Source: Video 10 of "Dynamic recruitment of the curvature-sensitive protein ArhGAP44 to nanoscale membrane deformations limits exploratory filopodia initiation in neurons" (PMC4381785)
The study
The authors culture rat hippocampal neurons and study how dendritic filopodia, thin actin-containing protrusions, are controlled. They focus on ArhGAP44, a protein with a membrane-curvature-sensing N-BAR domain and a GAP domain that acts on the small GTPases Rac1 and Cdc42. They change the levels of these proteins and film living dendrites.

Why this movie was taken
It is one of a set in which a possible target of ArhGAP44 is overexpressed alone, to compare with other conditions. This neuron was transfected with wild-type human Cdc42 at 11 days in vitro and imaged 24 h later. One greyscale panel shows the fluorescence of the transfected cell, with a stretch of dendrite in view; the caption does not say which fluorescent label is used. Spinning disc confocal; one frame every 60 s, 9 frames, clock 0 to 8 min printed at top right. Scale bar 2 µm.

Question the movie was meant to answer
How do the dendrite and its protrusions behave over several minutes in a neuron with extra Cdc42?

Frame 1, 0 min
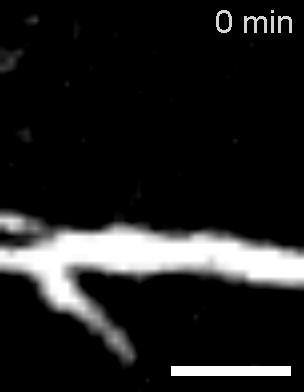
This is a stretch of dendrite from a rat hippocampal neuron at about 12 days in vitro, an age when such neurons are still building synapses and dendrites send out filopodia to sample nearby axons. In other work, a filopodium grows when actin polymerises against the membrane at its tip and shortens when retrograde flow and disassembly win. Cdc42 is a membrane-associated GTPase switch that, when GTP-bound, drives actin assembly through effectors such as N-WASP–Arp2/3 and formins. GAPs such as ArhGAP44 can promote its return to the inactive state. The extra Cdc42 here is wild type, so it still depends on the cell's own GEFs and GAPs; the movie asks whether more of the switch changes how protrusions start, lengthen or retract.

At the start the dendrite already carries one well-formed protrusion, about 2 µm long, broad at its base, tapering and without a bulbous head, so it resembles a filopodium more than a mature spine. A second process meets or lies against the shaft near this base; its origin is unclear. The opposite side of the shaft has only low swellings, which could be initiation sites or merely uneven membrane. The saturated shaft hides internal detail, and one frame cannot show which protrusions are moving.

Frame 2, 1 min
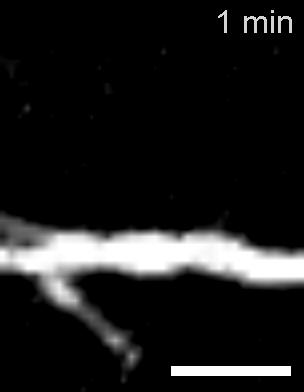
The filopodium persists over this minute but changes shape more than length. Its attachment to the shaft and its middle look thinner and dimmer, leaving a brighter swelling just beyond the base and two small beads near the end. The main tip stays almost where it was, so growth and retraction are probably close to balanced. A faint thread of perhaps 0.3 µm leaves the end at an angle, possibly a fine probe.

Most of the thinning is probably not biological: the shaft also dims and narrows, and the second process beside it loses about half its signal, which together point to a small focus shift. Some real change may be hidden in it, such as cytoplasm moving back into the dendrite or local rearrangement of actin. With the label unknown, the beads could be pockets of volume or local enrichment of the labelled protein.

No new filopodium clearly emerges: extra wild-type Cdc42 has not produced a burst of initiation here in this minute.

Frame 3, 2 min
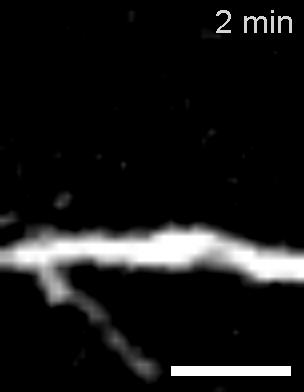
The filopodium now lengthens: its main tip moves outward by about 0.4 µm, mostly along its existing axis, so tip assembly probably outpaces retrograde flow and disassembly this minute. That would need a net gain of only two or three actin subunits per second per filament, well within what filament ends can add. Extra Cdc42 could favour this through formins or Arp2/3, but one extension cannot be tied to it.

The process stays dim and beaded as it extends, so it gains length without visibly filling. A kink sharpens at the proximal swelling, where the first half micrometre leaves the shaft steeply before the rest turns outward. A flexible or locally rearranged actin core could bend like this, as could a tip held against the substrate while the base shifts. The faint terminal thread has gone, and the new tip lies to one side of it, so it was probably not the leading probe suggested earlier.

The second process fades to fragments, by withdrawal or by leaving focus. The shaft margin remains uneven, with no clear new filopodium.

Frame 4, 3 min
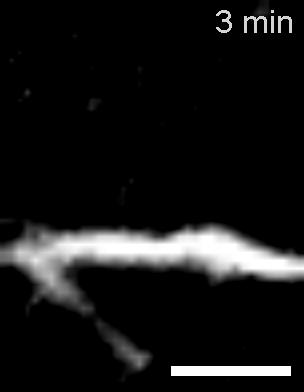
The filopodium now reorganises rather than growing on: its main tip pulls back by about 0.2 µm, roughly half of the last minute's gain, so retrograde flow and disassembly probably win briefly at the end. Meanwhile its base broadens into a wedge merging with the shaft, and the sharp kink relaxes into a straighter line. The kink was therefore a passing bend, not a fixed feature of the core. Cytoplasm or membrane may be moving into the base, or branched actin may be widening it, which Cdc42 could favour through N-WASP and Arp2/3. A narrow, dim neck separates this base from a broader, brighter distal segment.

Faint threads of about 0.3 µm leave the base and tip, perhaps as secondary probes, though an earlier thread like these vanished within a minute.

Further along, the dendrite shows a low bump of about 0.2 µm on the filopodium's side. It could be an initiation site, but the shaft outline shifts there too, so only persistence or lengthening would support that.

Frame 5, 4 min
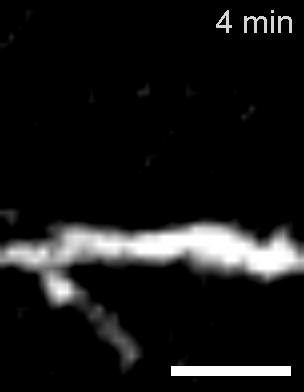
The dendrite now pushes out a new small protrusion on the side opposite the filopodium, near the far end of this stretch: a tapered peak about 0.4 µm high where the margin was nearly smooth a minute ago. It is as bright as the shaft and broad at its base, so cytoplasm has probably followed the membrane outward. Branched actin downstream of Cdc42 could drive this, but one frame cannot separate initiation from a passing ruffle. The low bump suggested earlier as an initiation site has flattened, leaving only a faint thread nearby, so it was probably transient.

The established filopodium keeps most of its length, while its end bends and shifts slightly back toward the shaft's axis. Its broad base condenses into a bright swelling about half a micrometre wide, beyond a dimmer neck, while the distal part stays thin and beaded. A swelling lay near here at 1–2 min, so material or membrane may repeatedly gather there. The side threads have gone, so they did not become stable branches.

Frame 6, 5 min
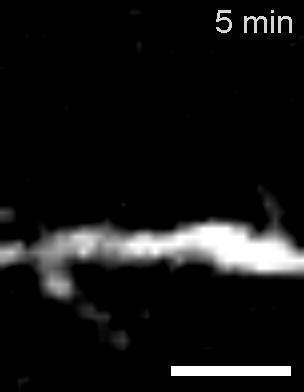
The dendrite's new protrusion turns into a slender process: the peak of the last minute loses its point and becomes a low shoulder of about the same height, as the notch beside it fills, and a thin, dim process about 0.8 µm long now rises from it, its tip roughly 0.6 µm further from the shaft. It appears while much of the dendrite is dimming, so better focus of the shaft does not explain it; this favours initiation over a passing ruffle. Actin in the peak has probably been remodelled into a thinner core. In other work dendritic filopodia contain Arp2/3-branched filaments of mixed polarity rather than the parallel bundle of classical filopodia (PMC9998662), so branching and elongation could both contribute. Extra Cdc42 could promote either, although neurons without it also form filopodia.

The older filopodium's distal part fades to disconnected beads, while its proximal swelling persists but dims. The adjoining shaft and the swelling dim together, so most of this loss is probably a local focus change rather than retraction. The apparent 0.4 µm shortening is therefore not a reliable measure.

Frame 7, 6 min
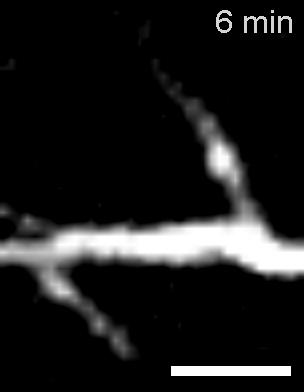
The dendrite now carries a long filopodium near its recent initiation site: it reaches about 3 µm from the shaft, against 0.8 µm a minute ago, and has a broad base, a bright swelling about 1.2 µm out and a thin, fading end. Signal on this side rises more than twentyfold, while the shaft brightens by about 1.4 times and the older filopodium roughly doubles, so recovery of the dendrite's own focus cannot account for it. If all of this is tip growth of one process, the tip advanced about 2.7 µm, needing a net gain of roughly 17 actin subunits per second per filament. In the study's companion Cdc42 movie (Video 9), a protrusion gains about 1.2 µm in a minute, so this would be unusually fast; formins, some of which Cdc42 can bind, might support it. The swelling may be cytoplasm or membrane following the tip outward.

Part of the process may instead have swung into the focal plane from above or below. The new base lies about 0.45 µm along from before, so its identity is not certain. The second process also reappears.

The older filopodium is continuous again, its tip about 0.2 µm beyond its last visible position, as expected if focus caused most of its gap.

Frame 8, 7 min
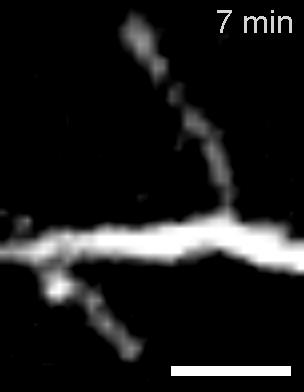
The newer filopodium persists and now reaches about 3.7 µm from the shaft, but it redistributes its contents more than it gains them. Its end, thin and fading a minute ago, is now a broad, brighter segment, while the swelling 1.2 µm out has dispersed: the distal third carries about three times the signal, the proximal part less than half, and the total is nearly unchanged. Cytoplasm or membrane has therefore probably flowed outward and filled the tip, though tilting within the focal plane could also even out the brightness. The continuous tip lies about 0.8 µm further out. A speck already lay on this line at 6 min, but it was no brighter than stray background, so real growth this minute could be anything from almost none to 0.8 µm.

The filopodium's base narrows to a dim neck and shifts about 0.35 µm along the dendrite. Beneath it the shaft peaks on the filopodium's side and is notched on the other, so the shaft bows slightly toward the filopodium. A soft cortex remodelling or being pulled could do this.

The older filopodium holds its length, and its proximal swelling condenses again although the shaft does not brighten, a recurring behaviour here. Long processes thus persist on both sides while material moves within them.

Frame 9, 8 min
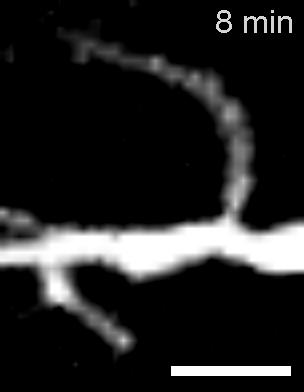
The newer filopodium appears to keep elongating as it bends into an arc. Its contour reaches roughly 5 µm, against about 3.8 µm a minute ago, and its distal half now runs almost parallel to the dendrite. If this is all growth, it needs a net gain of about seven actin subunits per second per filament. The shaft also brightens by about a third, as does the filopodium, so better focus may reveal more of the end. The middle bows one way by about 0.7 µm while the tip sweeps the other way by about 1.2 µm, which suggests a flexible core, perhaps bent by flow or uneven adhesion. A small fork marks its end. Its base stays within about 0.1 µm, and the dim neck brightens more than the shaft does, so it probably fills with cytoplasm.

The older filopodium's tip draws back about 0.2 µm while its proximal swelling merges with the shaft through a thick stalk. The shaft bulges about 0.3 µm between the two filopodia, perhaps from cytoplasmic movement.

Over eight minutes, this dendrite combines a persistent filopodium with one striking, probable initiation. Attributing that to extra Cdc42 requires control neurons.

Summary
Dendritic filopodia lengthen when actin assembly, largely at their tips, outpaces retrograde flow and disassembly; Cdc42 can favour assembly through Arp2/3 and formins. This Cdc42-overexpressing dendrite shows two contrasting protrusions. The older filopodium, about 2 µm long at 0 min, persists throughout. It gains about 0.4 µm by 2 min, then loses it, ending slightly shorter than it began. The whole dendrite dims from 0 to 5 min and then recovers, so the filopodium's fading over that period, and its apparent loss at 5 min, are probably mostly focus. Its basal swelling brightens at 4 and 7 min without the shaft, so those changes are probably real.

On the opposite side, the shaft raises a 0.4 µm peak at 4 min, which carries a thin 0.8 µm process at 5 min. A process reaching about 3 µm stands near there at 6 min, shifts its contents outward at 7 min, and bends into an arc of about 5 µm contour by 8 min. This is probably one filopodium growing from that peak, but its base shifts and focus changes, so identity and speed remain uncertain. Smaller bumps and threads vanish within about a minute.

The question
The movie answers partly. It shows that this dendrite remains structurally active with extra Cdc42: it keeps one filopodium of nearly constant length (0–8 min) and probably initiates another that becomes more than twice as long (4–8 min). Most of the visible shaft stays free of lasting new protrusions, so there is no general burst of initiation. Neither long filopodium visibly matures into a spine with a stable head.

In the study's other Cdc42 movie (Video 9), an existing protrusion grows from about 0.7 to 2.3 µm in two minutes and then shrinks to about 0.4 µm. In a marker-only neuron chosen as a stable example (Video 1), one protrusion stays at 1.5–1.8 µm for over 40 min. The contrast fits more dynamic protrusions with Cdc42, but these are single, selected examples. Elsewhere, a permanently active, palmitoylated Cdc42 raised filopodium number (PMC3049770); the wild-type protein here need not act alike.

This movie cannot show whether Cdc42 caused its events: it has one stretch of one neuron and no measure of Cdc42 level or activity. One-minute intervals and focus changes also obscure the fastest extension, between 5 and 6 min.

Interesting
1. The newer filopodium's base moves about 0.9 µm along the dendrite between 4 and 7 min, then stays nearly still. Its actin root may slide through a soft cortex, or a second filopodium may have replaced the first. Confidence is low to moderate; imaging LifeAct and a membrane marker in z-stacks every 2–5 s would decide.

2. The older filopodium's swelling re-forms about half a micrometre from the shaft. It may be a local actin patch, or a wide spot where cytoplasm collects. I am fairly confident of its recurrence, but not its cause; compare a volume dye with labelled actin, and test Arp2/3 inhibition.

3. The shaft bows toward the newer filopodium by about 0.1 µm at its base from 6 min, with a peak beneath the filopodium and a notch opposite by 7 min. The filopodium may be adhering and pulling on the shaft; in other work dendritic filopodia contain contractile myosin II (PMC9998662). The shaft was already uneven there earlier and the shift is close to the limit of resolution, so confidence is low; laser-cutting the filopodium should release the shaft if it is under tension.

